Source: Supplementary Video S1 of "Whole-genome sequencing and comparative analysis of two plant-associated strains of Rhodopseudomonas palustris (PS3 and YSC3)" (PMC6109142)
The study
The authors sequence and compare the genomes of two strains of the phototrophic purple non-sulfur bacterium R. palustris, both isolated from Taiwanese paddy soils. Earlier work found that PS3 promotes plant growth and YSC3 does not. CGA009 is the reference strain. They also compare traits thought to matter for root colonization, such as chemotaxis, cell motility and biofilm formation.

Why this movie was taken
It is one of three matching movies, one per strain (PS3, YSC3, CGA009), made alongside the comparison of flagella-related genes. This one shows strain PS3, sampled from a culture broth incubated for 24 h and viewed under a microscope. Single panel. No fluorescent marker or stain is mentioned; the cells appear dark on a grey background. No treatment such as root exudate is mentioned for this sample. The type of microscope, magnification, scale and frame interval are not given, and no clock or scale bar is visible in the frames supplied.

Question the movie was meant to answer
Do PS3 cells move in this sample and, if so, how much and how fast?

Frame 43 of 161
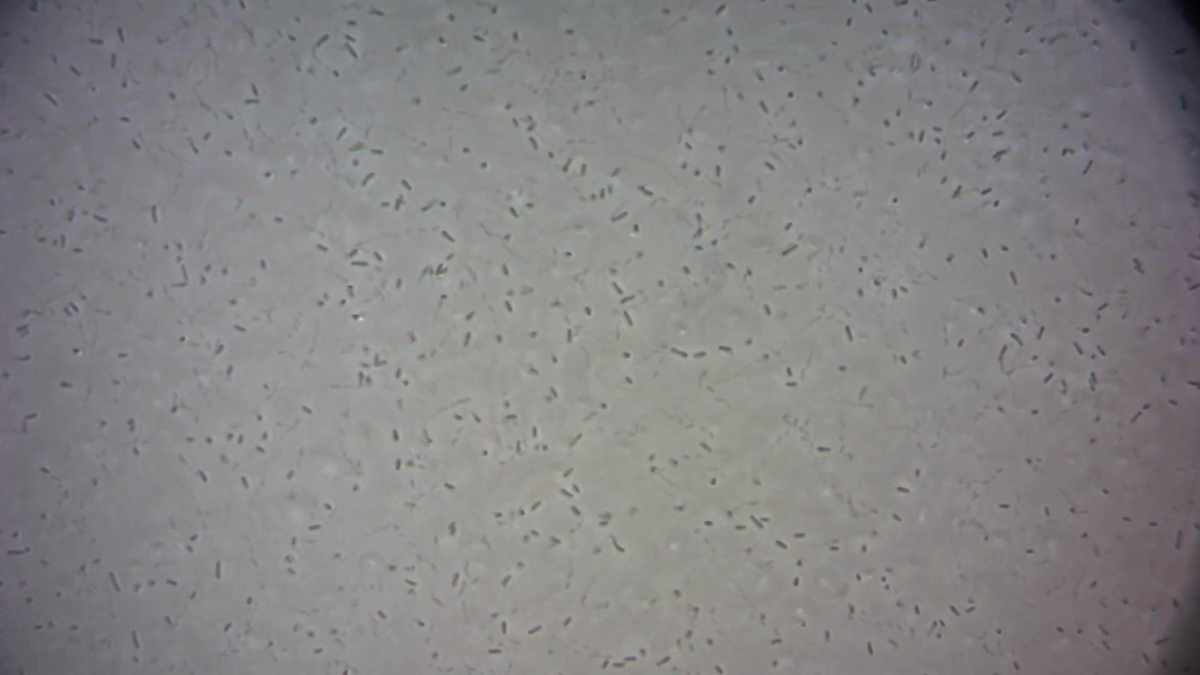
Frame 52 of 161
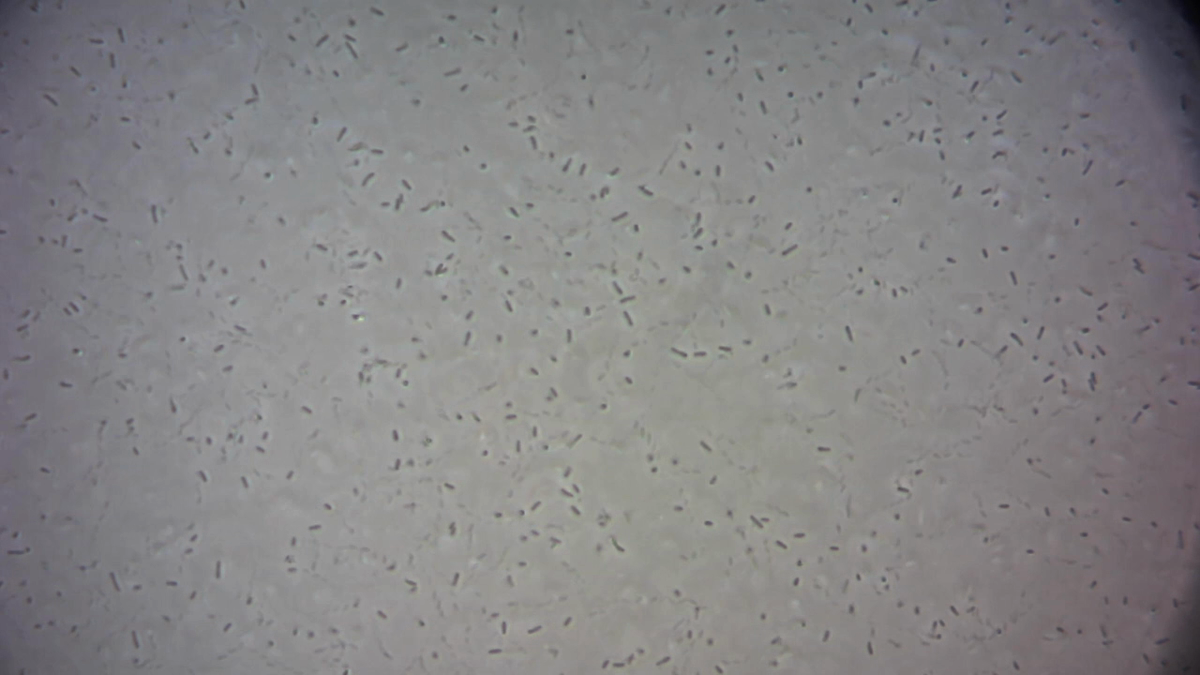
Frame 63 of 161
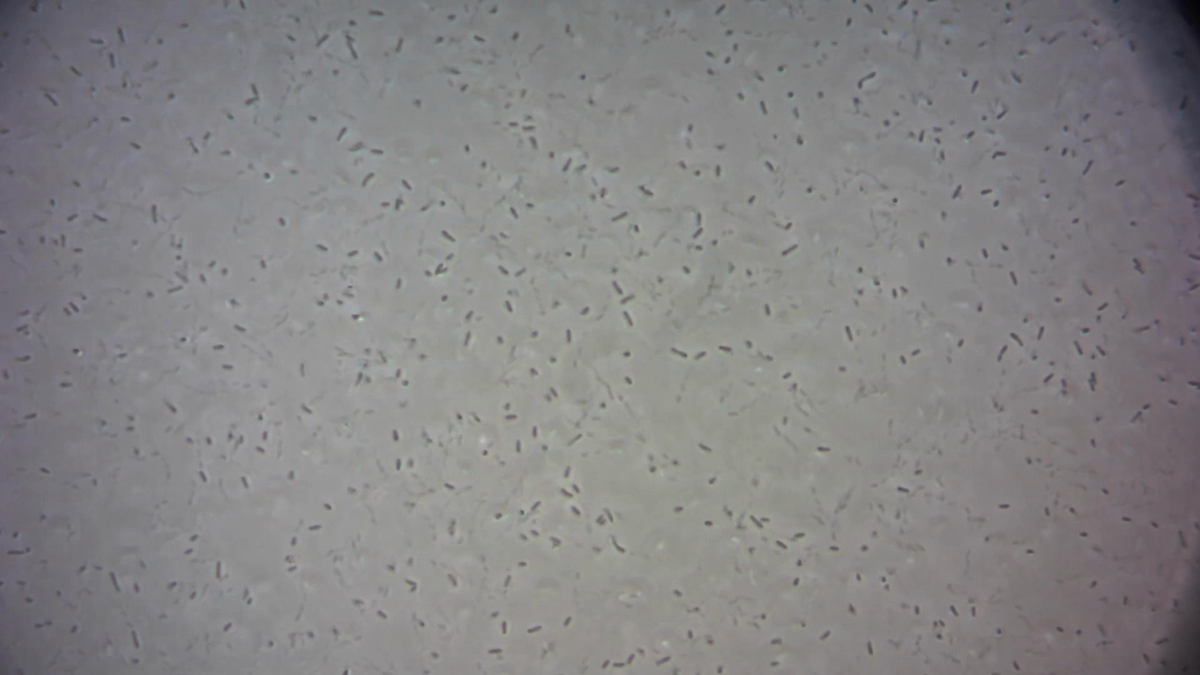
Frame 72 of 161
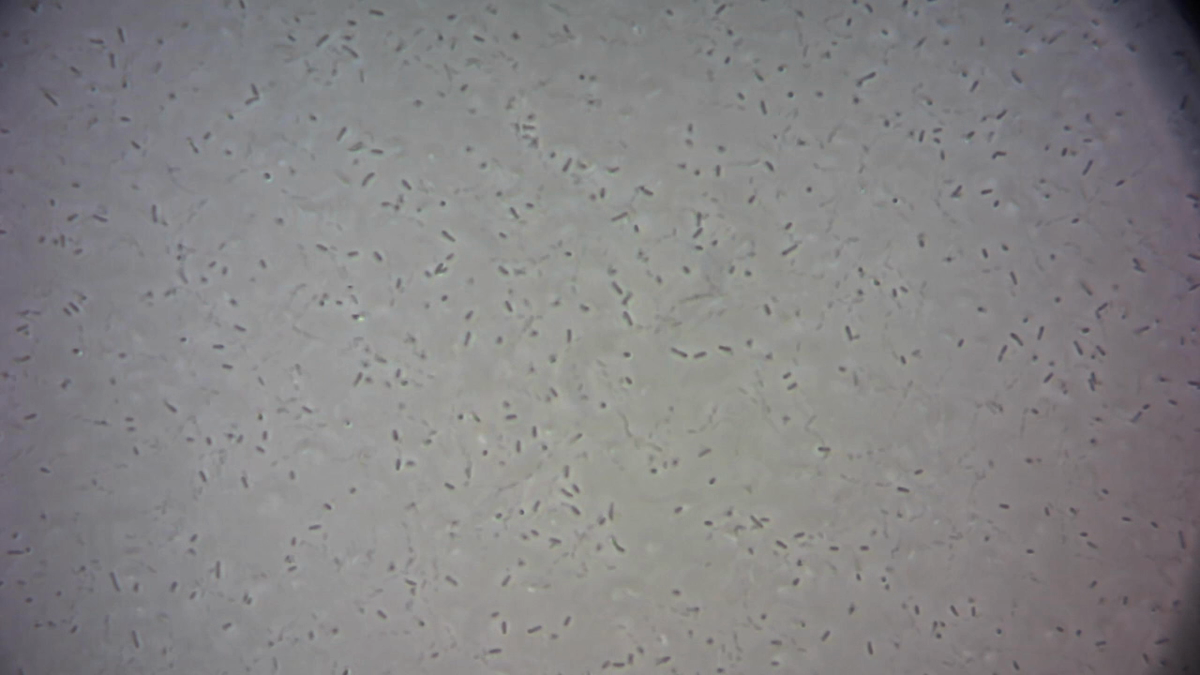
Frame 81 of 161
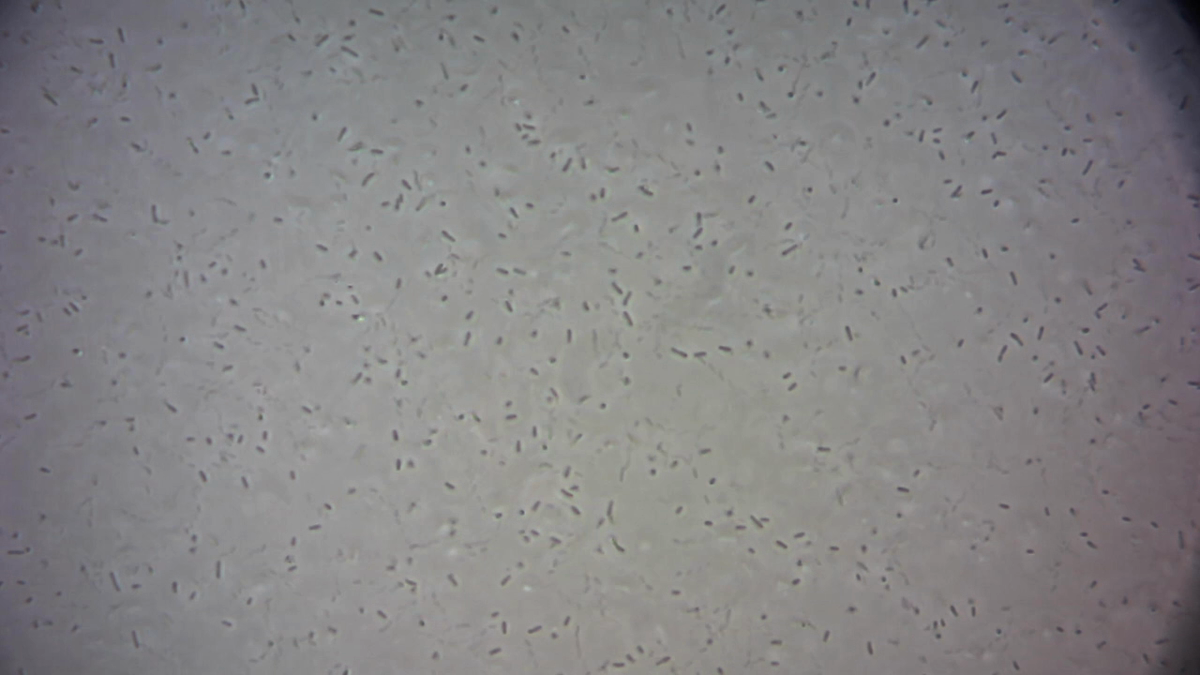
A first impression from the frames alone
Settling cells repeatedly form L or V pairs whose ends adjoin. Seen: two L pairs form (about frames 36-40 and 64-72), the second with the newcomer's inner end at the foot of a held rod. Two V pairs last through most of the movie, and a small cell and a rod come to adjoin late. In the second L the newcomer pivots while keeping that end beside its neighbour. Established: some budding alphaproteobacteria, including R. palustris, form rosettes joined at adhesive poles. Inference: PS3 cells may stick pole to pole, so some 'surface' attachment could be cell-to-cell attachment and an early rosette. Lasting V pairs could also be sisters that have not separated after budding.

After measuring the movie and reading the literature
Bacteria in V-shapes are mostly chance neighbours
Some resting PS3 bacteria do sit end to end in L or V shapes, but in this one film such pairs (4 to 8 at a time among about 285 rods) are no more common than in shuffled layouts, so bonding between cells is not shown, although the few pairs that could be followed do not rule it out.

What could not be tested comes first: the film has no stain, mutant or flow, so nothing here shows what holds a cell, or proves that no pair is bonded. What can be tested is whether end-to-end pairs are unusually common and whether they move as jointed pairs.

The pairs are there. The view is steady, with about 75 distinct images among 161 frames. Both L pairs form as described and two V pairs last, but of the four only three move enough to read.

Those three give mixed evidence. In the first L, a faint in-line streak folds into a corner by frame 41, and then the near ends part from about 4 to 14 pixels by frame 71. In the V at upper left, the lower rod turns about its far end, which holds within about 3 pixels, while the end beside its partner ranges over 8. That is the wrong end for a shared joint. The second L goes the other way: the newcomer pivots on the end beside its neighbour and the gap opens only from about 5 to 8 pixels before it leaves. A tether to the glass and a loose joint both fit that.

The count is clearer. V or L contacts number 8, 4 and 5 in three windows, among about 285 rods, against 7.3, 6.1 and 6.0 in jittered layouts. Pasting 12 L pairs into the picture recovered 11 or 12 in every trial, and the counter finds three named pairs once in place. It misses the narrow V at (438,268), and an excess of some 5-8 pairs could hide in the spread. Pivoting alone needs no partner: 41 of 172 followed rods look pivot-like, 22 without a near neighbour, in an unvalidated automatic census.

YSC3 shows no V or L excess either, but it does have more close contacts of all angles than jitter gives, 47-51 against about 31. Chains or dividing cells may explain this; it was not tested. CGA009 shows larger clusters and about three times the biofilm in Supplementary Fig S3, but is denser, and its pairs were not counted.

The paper uses the films only to rank speed and lists upp adhesin genes in all three strains. The nearest paper opened describes single-pole attachment in a Bradyrhizobium relative; the key R. palustris adhesin paper could not be opened.

Verdict: adjoining PS3 pairs are real, but their special frequency is not. Separately held chance neighbours, with perhaps a few sisters, fit best; weak pole contact in one pair remains possible.

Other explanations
1. Unseparated sisters for some pairs (about 20% as main cause). For: L1's two rods arrive as one in-line streak about 24 px long that hinges; V438 never changes; YSC3's extra contacts are mostly not V/L. Against: L1 may be two cells blended by frame conversion; no division is seen.
2. Pole-to-pole adhesion or early rosettes (about 12%). For: L2 stays beside its neighbour at a nearly fixed end; upp genes are listed in all three strains. Against: no excess of V/L pairs in PS3 or YSC3, V255's far-end hinge, L1's parting, no star of three or more cells identified in PS3. Blobs over 3x the median hold 1.0% of cell area in S1, 2.4% in S2, 12.0% in S3, but S3 is denser.
3. Image artefact (about 3%): blends make ghosts, but the main pairs persist over many distinct images.

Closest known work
Nearest opened: PMC12727192, Bradyrhizobium attaching to roots by single poles, needing uppC/uppE, genes found by homology to R. palustris CGA009. Same: single-pole attachment in a relative. Differs: plant surface, mutants, no pair statistics.
PMC4641667 (opened by keyword): Phaeobacter rosettes joined at poles, polysaccharide at every centre. Same: the proposed geometry. Differs: true stained stars, another clade.
PMC4472842 (opened by keyword): R. palustris biofilms; nothing on poles or rosettes returned.
PMC5288825 (R. palustris UPP and biofilm): could not be opened, known here only from its title in a reference list.
PMC6109142: the source, opened. Left as new: nothing beyond a null count of V/L pairs in these films.

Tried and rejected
Could not be run: lectin stain, adhesin mutant, flow or pull test. CGA009 pair count not run.
First contact statistic dropped fused blobs and used a loose 10 px limit; replaced by split blobs and an angle window. The injection in a check added entries to the cell list, not to pixels; a check repeated it in pixels.
Limits: jitter ranges reach 11-16 pairs from 25 draws, so an excess of perhaps 5-8 pairs could hide. Narrow pairs like V438 are missed; 9-14 long or bent objects per PS3 window stay unsplit. End-to-end against end-to-side is uninformative, since shuffled short rods also meet end to end. At 10 px, V/L counts are 15, 8, 7 against 11.8, 11.2, 9.9: the first is above its mean but inside its range.

